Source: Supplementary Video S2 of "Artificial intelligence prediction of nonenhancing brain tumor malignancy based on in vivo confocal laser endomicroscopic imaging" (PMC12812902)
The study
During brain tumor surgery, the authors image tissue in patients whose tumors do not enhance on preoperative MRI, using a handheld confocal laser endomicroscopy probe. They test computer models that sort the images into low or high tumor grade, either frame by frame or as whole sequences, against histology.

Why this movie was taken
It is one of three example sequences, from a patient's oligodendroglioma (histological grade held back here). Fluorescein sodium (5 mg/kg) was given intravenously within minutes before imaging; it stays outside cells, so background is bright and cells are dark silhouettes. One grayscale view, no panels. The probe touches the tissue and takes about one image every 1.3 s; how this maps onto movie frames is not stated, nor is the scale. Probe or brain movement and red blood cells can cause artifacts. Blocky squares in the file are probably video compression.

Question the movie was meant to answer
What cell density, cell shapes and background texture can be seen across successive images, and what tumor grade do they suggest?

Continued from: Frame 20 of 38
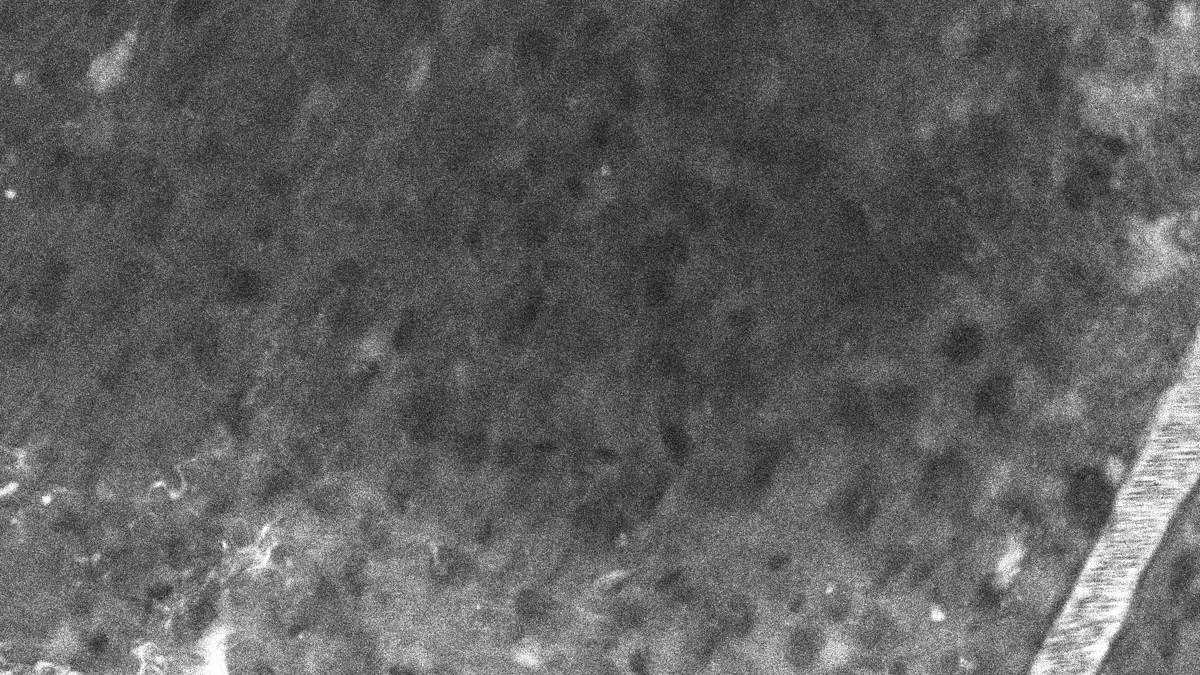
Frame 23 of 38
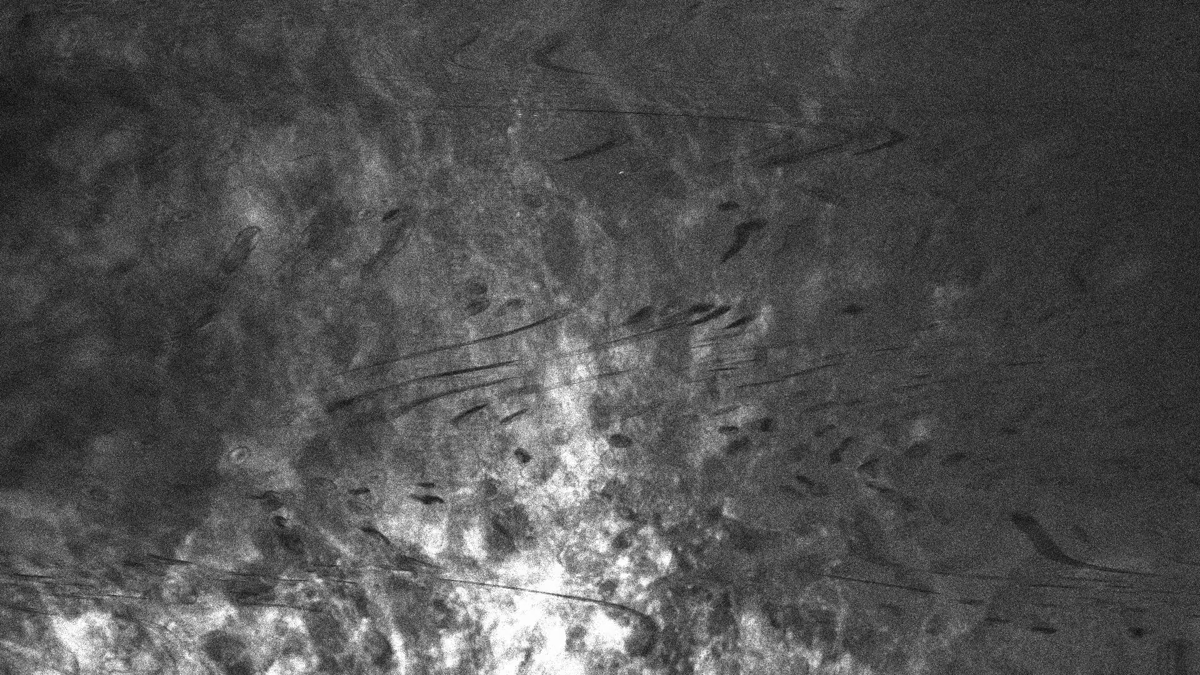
The parenchyma beside the narrow vessel briefly shows finer structure, and then the dye-rich layer with loose red cells appears again. At first the fixed somata and the still-striped vessel merely shift together. The matrix then sharpens with little overall brightening, and the curled strands resolve into thin, branching, partly beaded lines. These lack the lumen and red-cell stripes of the vessel, so injured neurites that took up dye, or dye outlining cell processes, are plausible; very fine capillaries remain possible. Labelled patches sharpen across the field at once, favoring a change of depth or contact over leakage from one vessel.

The newest image does not continue this scene. Its patches match the dye-rich fields of frames 1 and 12 with only a small displacement, although the vessels have meanwhile slid most of the way across the view. It is therefore either a layer carried with the probe or, more likely, a neighbour of frames 1 and 12 placed out of order. Small dark bodies, some ring-like, and long curved or hairpin streaks are probably red cells in a fluid film. Larger soft silhouettes lie in uneven, strongly labelled matrix, some close together, but overlying blood makes density unreliable. The low-to-moderate cellularity reading stands on the clearer preceding images.

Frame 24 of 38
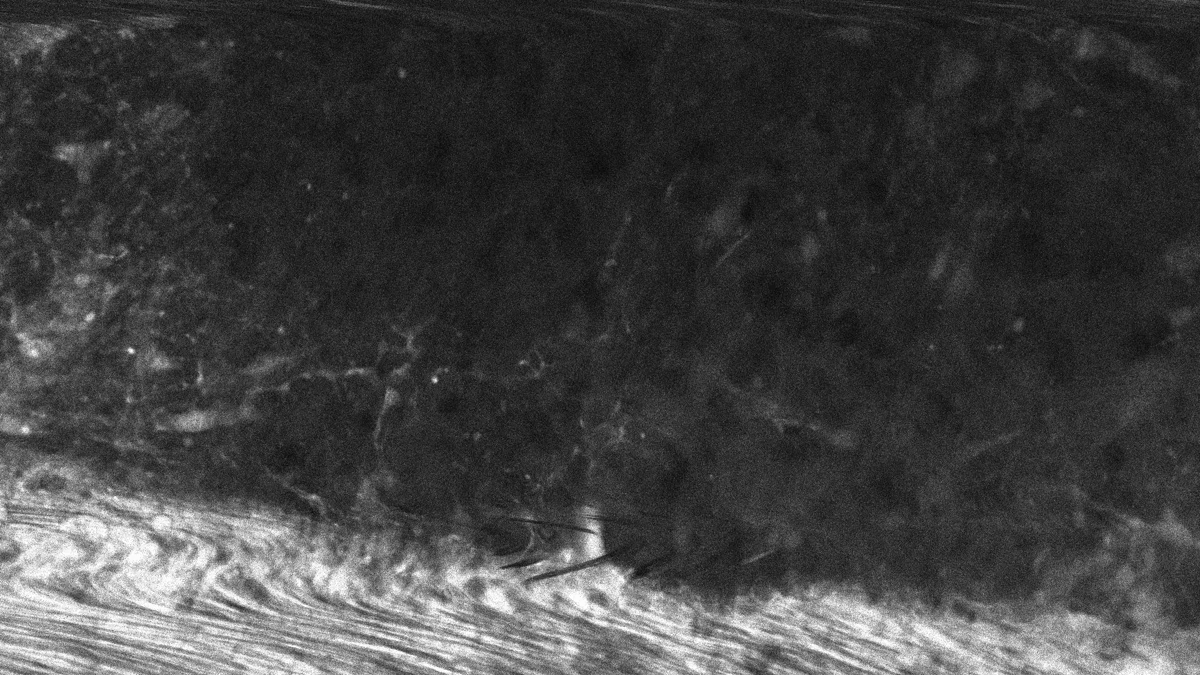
The parenchyma with branching labelled lines is back, displaced sideways, and a broad dye-filled band has come fully into view beside it. The same lines, bright puncta and labelled bodies were present in frame 22 and have moved together by roughly 120 µm if the field is 475 µm wide. This is continuing tissue, not a new site, and again nothing records the dye-rich image in between. The parenchyma is about half as bright as in frame 22 although its lines persist, so a change of depth, contact or brightness setting explains the dimming better than dye clearing from the matrix. A few dark, hooked streaks over the band's margin are probably loose red cells.

The thin, partly beaded lines show no flow stripes, which fits dye tracing cell borders or injured neurites, though collapsed or very fine capillaries remain possible. Spindle-shaped and teardrop labelled bodies among them could be damaged cells that admitted dye; fluorescein enters dead cells more readily than living glioma cells in culture [PMC12066426]. Macrophages, capillary segments or autofluorescent cells are alternatives.

The band may be a large perfused vessel whose plasma and red cells streak along the scan, but movement smearing dye-rich tissue could also give its zigzags. Faint silhouettes show no crowded sheet of cells, and low contrast could hide many.

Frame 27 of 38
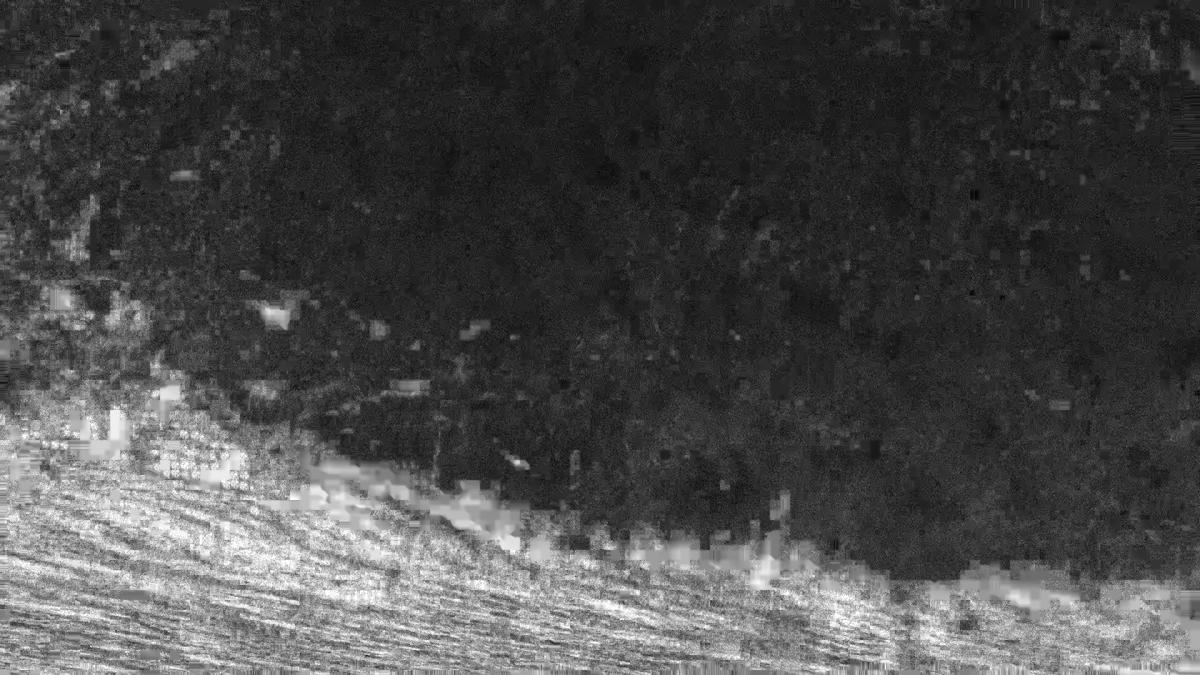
The dye-filled band is most likely a large perfused vessel, resolving the choice I left open. Its stripes are drawn anew in each image, while the branching lines and puncta in the adjacent parenchyma stay sharp and drift together as one tissue through frame 26. Movement strong enough to smear the band should have smeared them too. The zigzags near the vessel's edge give way to straighter streaks within one image, so red-cell flow there probably changed or the optical section shifted. The hooked streaks vanish as well, as expected of loose red cells.

The labelled lines keep their shape. A brighter strand flares where it meets the band before fading, so a small side branch is plausible, though no flow is visible in it.

In the newest image the bright margin sits about 40 µm further into the parenchyma, if the field is 475 µm wide, but this cannot be read as widening. Much of the dim parenchyma there repeats the previous image down to its speckle, so compression has updated the bright lumen without updating its surroundings. A probe shift could produce the whole effect. The repeated parenchyma adds no new cells and nothing about grade.

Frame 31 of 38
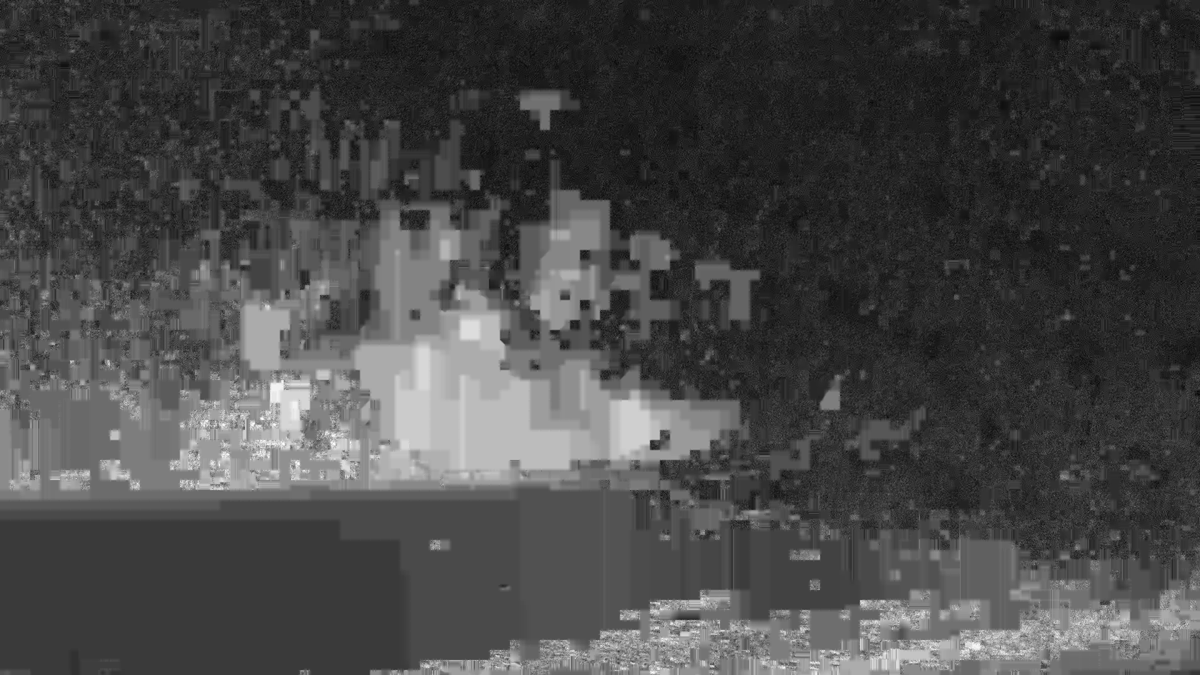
The large vessel probably stays perfused for most of this interval, since its lumen keeps fine streaks like those of labelled plasma and moving red cells. Its margin stands slightly further into the parenchyma and then changes little, but true dilation, leakage and a probe shift cannot be separated. Much of the dim tissue beyond the margin is carried over from earlier images while only brighter parts are redrawn, so the border joins tissue seen at different moments.

In the newest image, flat, dim blocks abruptly replace most of the lumen, while stripes survive only in a remnant. Compression has erased the tissue detail, so this is not evidence that flow stopped, a clot formed or plasma cleared. The featureless bright patch over the former margin likewise cannot be read as dye escaping. The apparently quiet, dim parenchyma is no fresh observation of the brain there, and its lack of cells says nothing about density. The evidence on grade is unchanged.

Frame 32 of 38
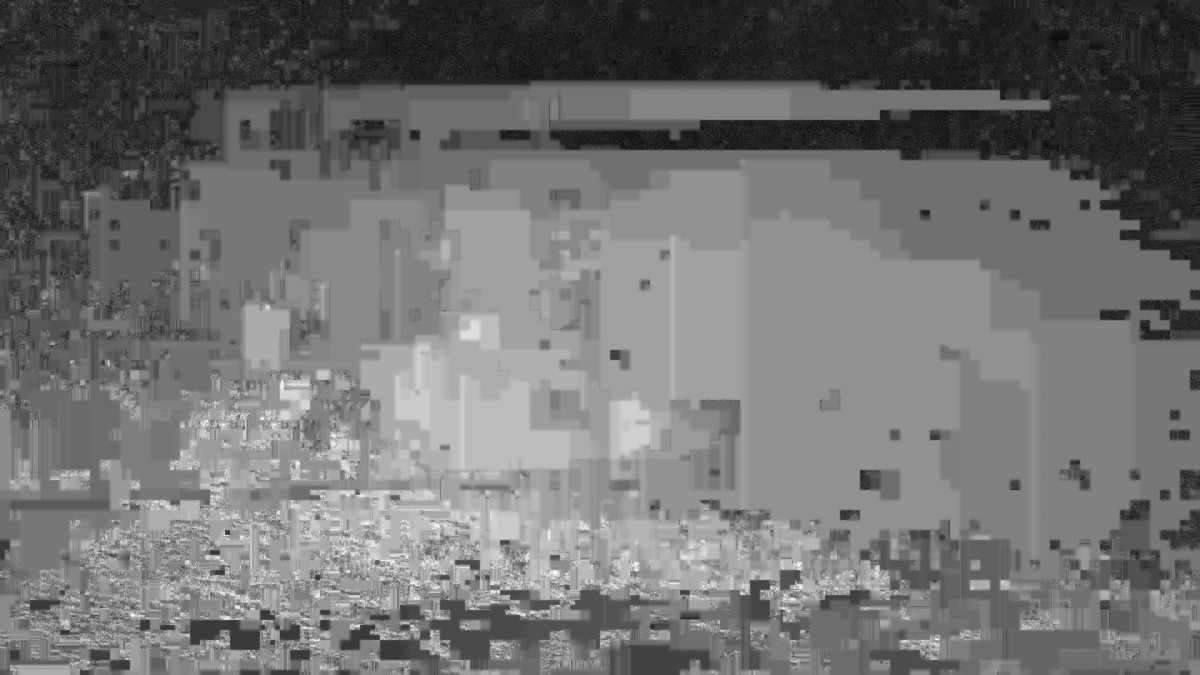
The state of the tissue can't be read in this image. Strong label reappears where the vessel lumen had been replaced by dim blocks, but its texture is too broken to show red-cell stripes or a wall. It could belong to the same vessel or to another dye-rich field, so neither perfusion nor plasma clearance can be inferred.

The parenchyma beyond the vessel jumps in one step from dim to uniformly brighter as flat, straight-edged blocks. Leaked dye would more likely spread from a wall as a gradient around dark cells, so a brighter view after a change in probe depth, contact or position, decoded without detail, is likelier. No cell silhouettes are resolved within the blocks. Their smoothness says nothing about cellularity, and the evidence on grade is unchanged.

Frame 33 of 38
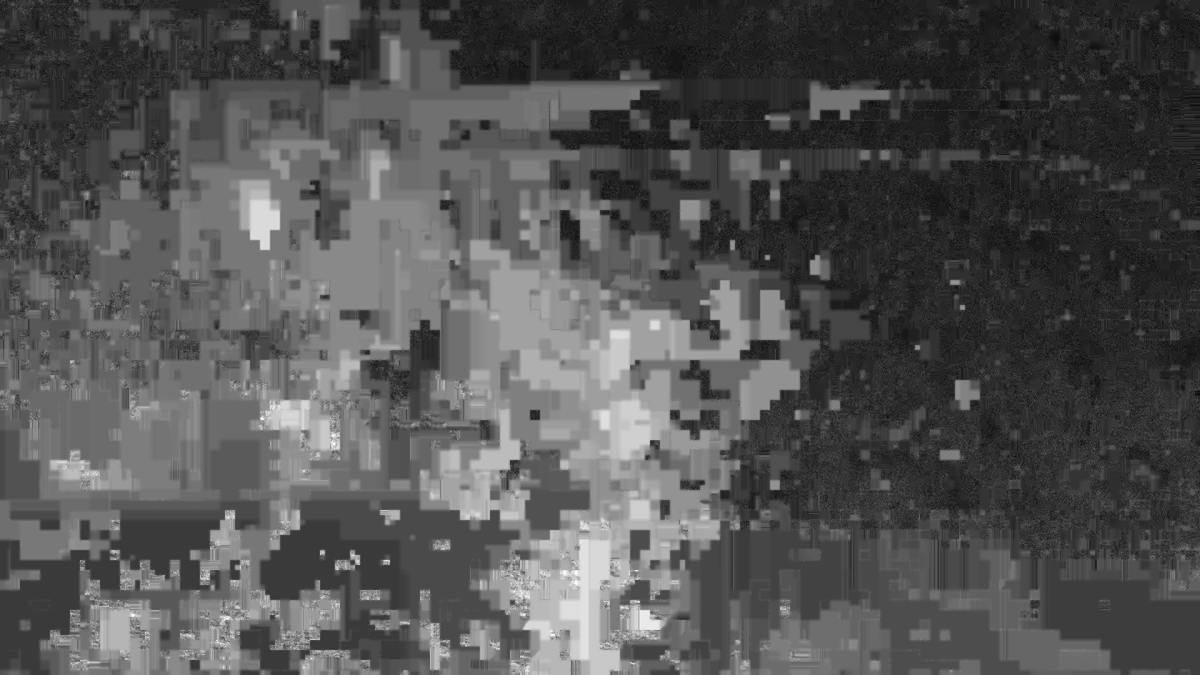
The large vessel is no longer the scene being drawn. The bright patches now take up the rough layout of the dye-rich fields in frames 1, 12 and 23, so this is most plausibly another image of that layer, heavily degraded by compression. It resembles those images more than the vessel images just before it, which again suggests that the file does not follow the order of acquisition. The irregular label is therefore better read as part of that surface or shallow layer than as remnants of the large lumen.

The dimmer tissue around the patches is mostly carried over, down to its speckle, from images before the bright blocks appeared. Its apparent return to dimness is not dye clearing from the interstitium, and its fine grain without somata or branching lines is not a fresh view of empty tissue. Perfusion and cell density are unreadable here, and the evidence on grade is unchanged.

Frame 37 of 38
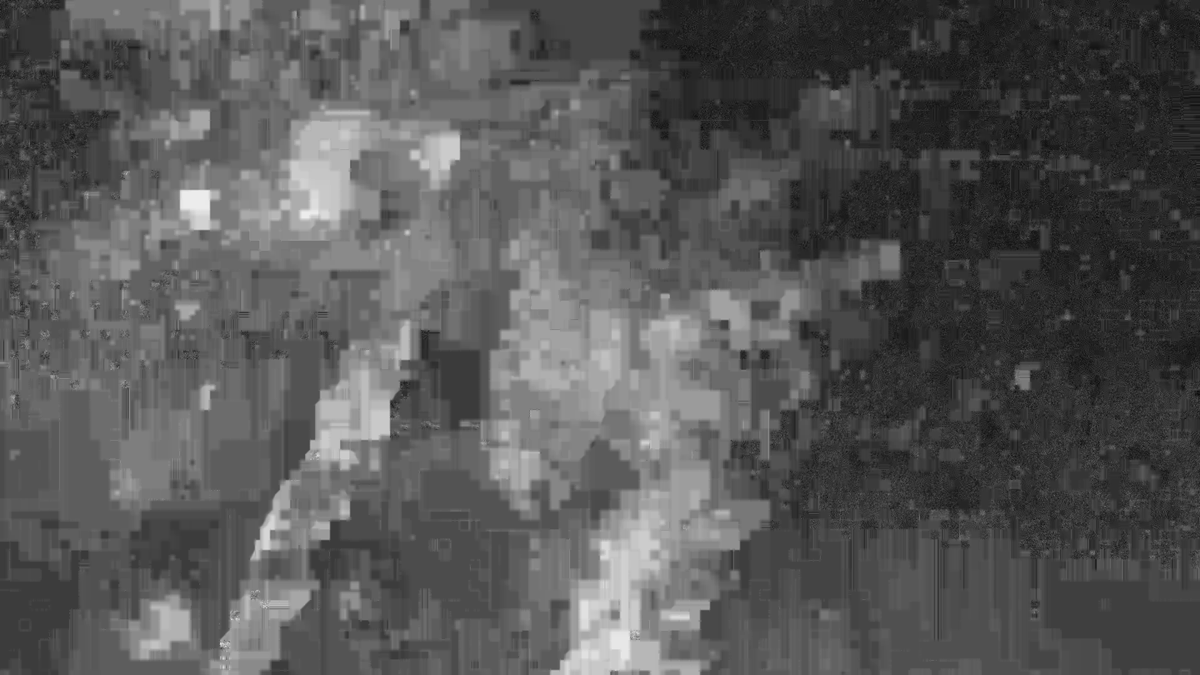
The tissue view passes from the dye-rich layer to the vessel network seen near the start. At first the bright patches keep the layout of frame 1, displaced by about 15 µm if the field is 475 µm wide. In the newest image a narrow oblique band emerges beside a broader, roughly parallel one, close to the positions of the narrow and right-hand vessels in frames 2 and 3. They are therefore most plausibly those same plasma-filled vessels, coming into focus as the probe reaches below the dye-rich layer. This order of views, layer first and vessels next, also supports placing these images between frame 1 and frame 2.

The vessels need not have opened or filled; a change of depth or position is enough. Neither band resolves red-cell stripes, so flow is not shown here. The curved patch around a dimmer center coincides roughly with a bright patch of the dye-rich layer beside the narrow vessel, so it gives no separate evidence of a vessel loop.

The far dim tissue largely repeats earlier, unrelated images and cannot be used for cell counts. The grade reading still rests on the clear images, whose separate cells in continuous matrix lean toward lower grade.

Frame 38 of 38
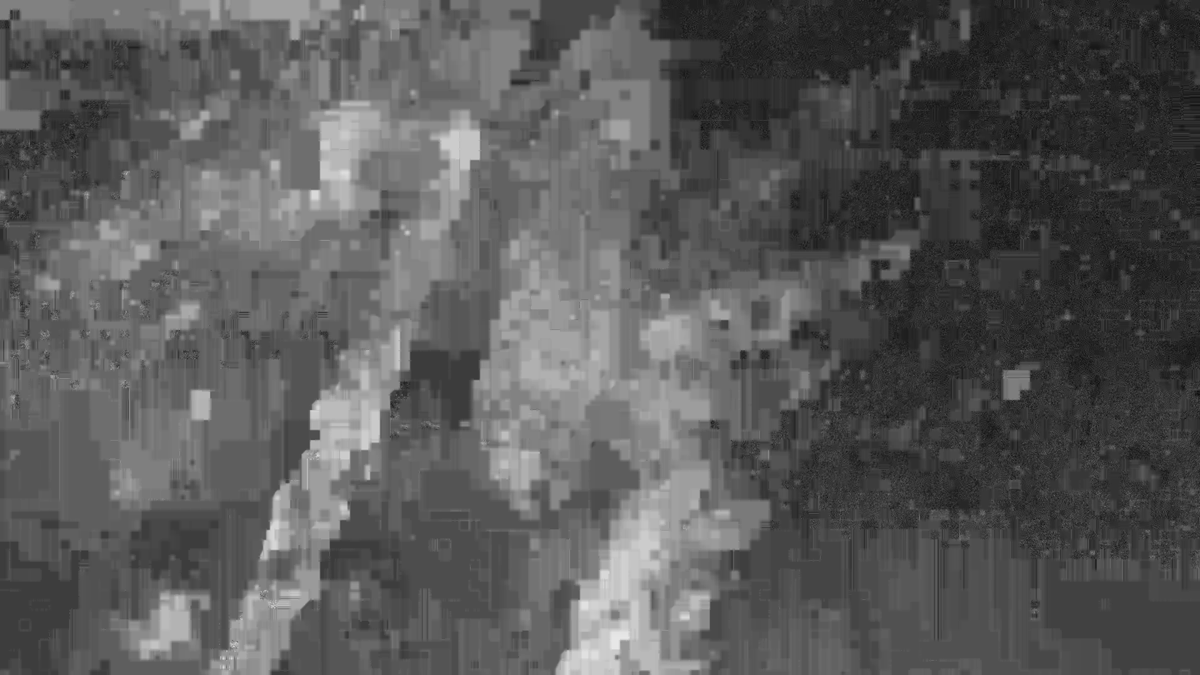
The last image shows the vessel network of frame 2 again, in coarse form. The narrow dye-rich band follows the narrow vessel along nearly its whole length, and the broader band follows the right-hand vessel, each within about 4 µm of its place in frame 2 if the field is 475 µm wide. Such a close match makes this image a probable direct predecessor of frame 2, misplaced at the end of the file, more readily than a chance return to the same spot. The vessels have come further into view since the preceding image rather than filled or dilated.

One arm of the curved patch lies on a bright stretch of the narrow vessel and the other on the patchy label beside it, so the patch is not a vessel loop. The thin strand reaching from the broader band into dim parenchyma has no counterpart in frame 2 and was already present in the degraded images before, so it is better explained by leftover blocks than by a side branch. No red-cell stripes are resolved, so flow is not shown in this image.

No cell bodies can be counted here, and compression could hide mild leakage. Across the sequence, the clearest parenchyma showed separate cells in continuous, finely mottled matrix, favoring lower grade, although that rests on a few small sites without nuclear detail.

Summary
Fluorescein circulates in plasma and outlines whatever excludes it: red cells within vessels, and cell bodies where dye reaches the matrix. Times are frame numbers; if each were one image, the movie would last about 50 s. Sizes assume a field 475 µm wide, as reported for a clinical probe of this kind [PMC9451600].

The file is very probably not in acquisition order. Frames 1, 12, 23 and 33–36 share one dye-rich pattern; frame 38 almost overlies frame 2; vessels in 11 and 13, and tissue in 22 and 24, continue as if nothing lay between. All this fits image files sorted by name as text (1, 10–19, 2, 20–29, 3, ...), which is an inference. The likely sequence is 1, 12, 23, 33–38, then 2–11, 13–22, 24–32.

Read that way, the probe first shows a dye-rich layer with drifting red cells (1, 12, 23, 33–36). Perfused vessels then emerge (37–38) and become sharp (2–11, 13), with a fourth vessel appearing, probably as depth shifts. Stripes and streaks indicate moving red cells, and sharp walls suggest that dye is largely retained. The probe then slides to parenchyma with separate dark somata (14–22) and on to branching labelled lines beside a large, probably perfused vessel (24–30). From frame 27, much dim tissue is carried over between images by compression; 31–38 keep only coarse layout. No progressive leakage or vessel dilation was established.

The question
Partly answered. Frames 14–22 are the best evidence: rounded to oval somata, the clearest about 12–20 µm across, lie mostly apart in continuous, finely mottled matrix. A rough count gives 800–900 silhouettes per mm² in frames 16, 20 and 21, but it depends on contrast. Frames 2–4 also resolve separate somata in a small patch beside the vessels, where the count is higher, so cellularity may vary. Together these suggest low to moderate cellularity and favor a lower-grade tumor. The brighter, patchier background of frames 1, 12 and 23 is one layer sampled repeatedly, beneath loose red cells, and should not count as several independent sites of leakage or density. Frames 24–26 add little, and frames 27–38 cannot be used for cell density. Tumor cells cannot be distinguished from neurons or glia, nuclei and mitoses are not visible, and few sites were sampled, so this is a leaning rather than a diagnosis. Sampling matters: a published nonenhancing oligodendroglioma was grade III because of discrete foci, although large regions were low grade [PMC8322731].

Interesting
1. Neighbouring blood streams differ in red-cell texture, with fine stripes beside coarser streaks (frames 2–11, 13–14). Two tributaries may bring blood at different speeds or hematocrits, or vessels may overlap at different depths. I am moderately sure that the textures differ, but unsure of the anatomy. Depth stacks and fast line scans along each lumen would test this.

2. Thin, branching, partly beaded labelled lines (frames 19–26) and dye-filled spindle or teardrop bodies (frames 4–6, 24–25) appear in parenchyma without visible red-cell stripes. They may be injured cells and neurites that admitted dye, macrophages, outlined processes or very fine capillaries. In culture, fluorescein accumulates preferentially in dead cells [PMC12066426]. My confidence in any identity is low. Matched biopsies stained for neurofilament, GFAP, IBA1 and CD31, compared with sites imaged before resection, could separate identity from surgical injury.

3. A fixed soma abuts the narrow vessel's wall, with other cells nearby (16–20). It could be a pericyte, an astrocyte or a tumor cell using the perivascular route. Its contact with the wall is fairly secure in projection; its identity is not. Depth stacks and site-matched staining for PDGFRβ, GFAP, OLIG2 and, if the tumor carries it, mutant IDH1 would help.

